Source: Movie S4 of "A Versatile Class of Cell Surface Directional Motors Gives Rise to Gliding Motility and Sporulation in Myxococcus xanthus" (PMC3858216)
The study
The authors ask how the bacterium Myxococcus xanthus assembles the polysaccharide coat around its spores, and what the Nfs proteins (needed for sporulation, related to the Glt gliding-motility proteins) and the Agl motility motor do in this. Sporulation is induced with 0.5 M glycerol and cells held in a flow chamber are imaged live.

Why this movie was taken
To image an Nfs protein and the coat sugar together on the same cell. It shows one sporulating cell, about 4 h after induction, expressing a functional NfsD-mCherry fusion (red) and stained with the FITC-coupled lectin GSL-I (green), which binds N-acetylgalactosamine, the main sugar of the spore coat. Unbound lectin was washed out. The two colours are overlaid in a single panel on a greyscale image of the cell; red and green overlap appears yellow. The file has 6 frames; playback is accelerated 360 times, but the interval between frames is not stated. No clock or scale bar is visible in the frames checked.

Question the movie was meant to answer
How do the NfsD-mCherry and lectin signals behave over time on the cell surface, and how do their positions relate to each other?

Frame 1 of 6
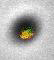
A Myxococcus cell turning into a spore must replace its rod-shaped, peptidoglycan-supported wall with a protective polysaccharide coat. In earlier work, glycerol triggers this without a fruiting body: rods shorten and round up over a few hours, Exo proteins make and export the coat sugar, and Nfs proteins in the cell envelope are needed to turn it into a compact, rigid layer. The Nfs proteins resemble the Glt gliding machinery, which is driven by Agl, a motor thought to run on the proton gradient. Sporulating cells do not need to glide, so Agl might instead move Nfs complexes around the surface, perhaps carrying coat strands with them. Following NfsD-mCherry and lectin-bound N-acetylgalactosamine on one cell tests whether protein and sugar move, and whether they move together.

About 4 h after induction, this cell has already become nearly round. Its coat sugar is concentrated in one patch in one half of the cell, a little less than halfway from the centre to the edge, rather than forming an even shell. NfsD largely coincides with it: the two patches are centred within about a twentieth of a cell diameter of each other. A little lectin signal extends toward the cell centre with weak NfsD, though coarse colour compression makes that offset uncertain. Co-localization fits NfsD being associated with the sugar, but one frame cannot show movement or physical attachment.

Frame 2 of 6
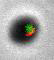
The coat sugar is not fixed in place on this cell. Its lectin-marked patch has swung around the cell by roughly a quarter turn, about three tenths of a cell diameter, while the cell itself has drifted less than a tenth of a diameter the other way. NfsD has turned in the same direction and nearly as far, by about a quarter of a diameter. The sugar is now ahead, so the two overlap only along one flank of the sugar patch, covering about half of the NfsD, with NfsD alone on the side the sugar came from. Neither has gone toward the middle of the cell; both lie slightly farther from it.

Because unbound lectin was washed out, the new position probably reflects displacement of labelled sugar rather than fresh staining. Transport by Agl-driven Nfs complexes would fit, with NfsD at the edge of the strands it carries, but this step does not test the motor. Rolling of the round cell could also shift surface marks, though it would not by itself separate them. The separation may be partly artificial if the channels were taken in sequence, or because colour compression is coarse, so it does not yet show that sugar and protein have detached.

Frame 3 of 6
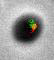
NfsD and the coat sugar are still turning in the same direction around the cell and have stayed associated. Even after allowing for a shift of the whole cell by about an eighth of its diameter, both lie farther along the surface. NfsD has advanced by about a sixth of a diameter and the sugar by about a ninth, so NfsD has partly closed the gap. Both signals are about a third fainter and cover less area, so the overlap has not grown in itself, but it now takes in a larger share of the visible NfsD. This weakens the idea that they were detaching in the previous frame.

The sugar now forms a fainter, drawn-out patch, with its lectin-only part ahead and NfsD concentrated toward the rear flank. Strands being dragged and rearranged by moving Nfs complexes could look like this, but the trailing NfsD does not show which one pulls the other. Sequential capture of the two channels could also make one signal lag. The cell shifted without changing its slightly oval shape or the direction of its long axis, so a turn of the whole cell in the imaging plane does not explain the shared movement. Rolling about another axis remains possible.

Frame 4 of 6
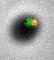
NfsD has kept moving while the coat sugar has nearly stalled, so the two no longer advance in step. The whole cell drifts slightly; relative to it, NfsD goes forward and outward by roughly a sixth of a cell diameter and reaches the margin, near one end of the slightly oval cell. It now lies beside the sugar, on its outer side, rather than behind it. The NfsD-only tail has gone, and nearly all the visible NfsD overlaps lectin, so the association persists.

The sugar patch is brighter and broader than the faint, drawn-out form before. With free lectin washed out, new staining is unlikely. Gathering of a fixed amount of strands should make the patch smaller, so more of the labelled sugar coming into focus or into view is the likelier explanation. Nfs complexes might be sliding along strands, but this is not shown. Simple rolling explains this step less well, because it should carry both marks together, yet perspective on a curved surface and sequential imaging could still alter their spacing. The sharp line between the signals is a compression edge, not a real boundary.

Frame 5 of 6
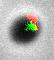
NfsD and the coat sugar now move in opposite senses, and the overlap breaks up. NfsD has edged forward and occupies a long arc along the margin at one end of the cell, while the sugar has stepped back against its earlier direction by roughly a tenth of a cell diameter, beyond the slight drift of the cell. Some NfsD still overlaps the outer flank of the lectin patch, but a larger share, about three fifths, is now lectin-poor, on the side the sugar has just left. The nearly complete NfsD overlap of the previous frame was therefore temporary, though the two signals remain adjacent.

One reading is that several Nfs complexes occupy this region and only some are engaged with the labelled strands at any moment. Alternatively, NfsD previously out of focus or on the hidden side has come into view; its total signal has more than doubled, which favours this for part of the arc. The sugar is also over half as strong again and covers more area, and with free lectin washed out, a change of focus or view explains that better than new staining. Rigid rolling alone does not readily explain the changed arrangement, but coarse colour compression and possible sequential imaging leave the size of the separation uncertain.

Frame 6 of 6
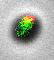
The coat sugar and NfsD have moved together again, and their overlap has been rebuilt on a different flank. The brightest lectin patch has shifted by about a quarter to a third of a cell diameter, away from the outer flank where it met NfsD, and has resumed its original direction after the backward step of the previous frame. Its upper end now reaches the margin, where about three quarters of the NfsD overlaps it and a small NfsD-only part remains behind. NfsD has gone the same way along the margin by almost a quarter of a diameter, while the cell outline barely moved. The sugar's path is therefore forward overall but not steady.

Lectin signal also covers about twice the area it did before, because a fainter extension now crosses the cell face without NfsD. Loosely held strands spreading from an anchored region could produce this, but so could refocusing, sugar coming into view from the hidden side, or compression noise.

Across the movie, sugar and NfsD both move and stay adjacent with changing overlap, which fits repeated, flexible engagement better than a rigid link. Rolling may contribute. In the study's companion recordings, NfsD circles an untreated cell but holds its place for most of the recording with the proton-gradient inhibitor CCCP; whether Agl moves the sugar would still need motor mutants imaged with lectin.

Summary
To become a spore, this Myxococcus cell must replace its wall with a polysaccharide coat. In earlier work, Exo proteins make and export the coat sugar, and envelope Nfs proteins help build it into a rigid layer. Agl, a motor thought to run on the proton gradient, may move the Nfs complexes.

The cell is already nearly round about 4 h after induction. Frame spacing is unknown, so events can be dated only by frame. In frame 1, one lectin-marked sugar patch largely coincides with NfsD in one half of the cell. Through frames 2 and 3 both turn the same way around the cell, with NfsD trailing. In frame 4 NfsD reaches the margin beside the nearly stalled sugar. In frame 5 the sugar steps partly back, leaving much of NfsD as a separate arc along the margin. In frame 6 the sugar resumes its first direction, reaches that margin, and overlap is rebuilt. NfsD ends roughly opposite its start, about 160 degrees around the cell, while the cell drifts by little more than a tenth of its diameter. Motor-driven transport fits, but was not tested in this movie.

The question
The movie answers partly. Both signals change position on the cell and stay adjacent, but their overlap changes. It is extensive in frame 1, limited to one flank in frame 2, a larger share of a fainter NfsD signal in frame 3, nearly all visible NfsD in frame 4, mostly lost in frame 5 and rebuilt in frame 6. The sugar therefore appears mobile and associated with NfsD, though not rigidly linked to it. Frames 4 to 6 are the best evidence against simple rolling as the whole explanation. The direction of the oval cell's long axis also stays within a few degrees while NfsD passes around one end of it, which argues against the cell turning in the imaging plane or rolling about its long axis. In the companion recordings, NfsD circles an untreated cell but stays within about 10 degrees for most of the recording with CCCP. This supports a need for the proton gradient, at least for NfsD. One cell, six frames, coarse colour compression and possible sequential imaging leave physical attachment, the size of the offsets and the force on the sugar unresolved.

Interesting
First, NfsD progresses in one direction at every step, while the sugar steps back in frame 5. NfsD might follow a persistent path while strands slip. Confidence is low to moderate; faster three-dimensional imaging with simultaneous channels and a fixed surface mark to measure rolling would test it.

Second, in frames 4 to 6 NfsD lies at the margin and the lectin-only part mostly toward the cell face. NfsD could hold one end or side of a strand bundle. Confidence is low, because projection could create this arrangement; super-resolution or correlative electron microscopy could locate NfsD along strands.

Third, the lectin signal is faint and drawn out in frame 3, then grows in strength and area through frame 6, about fivefold in total, although free lectin was washed out. NfsD signal also falls and recovers, so bleaching alone cannot explain the changes. Labelled strands might be spreading, or coming into focus from the hidden side, before the coat becomes rigid. Confidence is low, since focus or display contrast could explain it; pulse-labelling with two lectin colours, with and without a proton-gradient inhibitor, could separate rearrangement from new sugar and test its energy source.

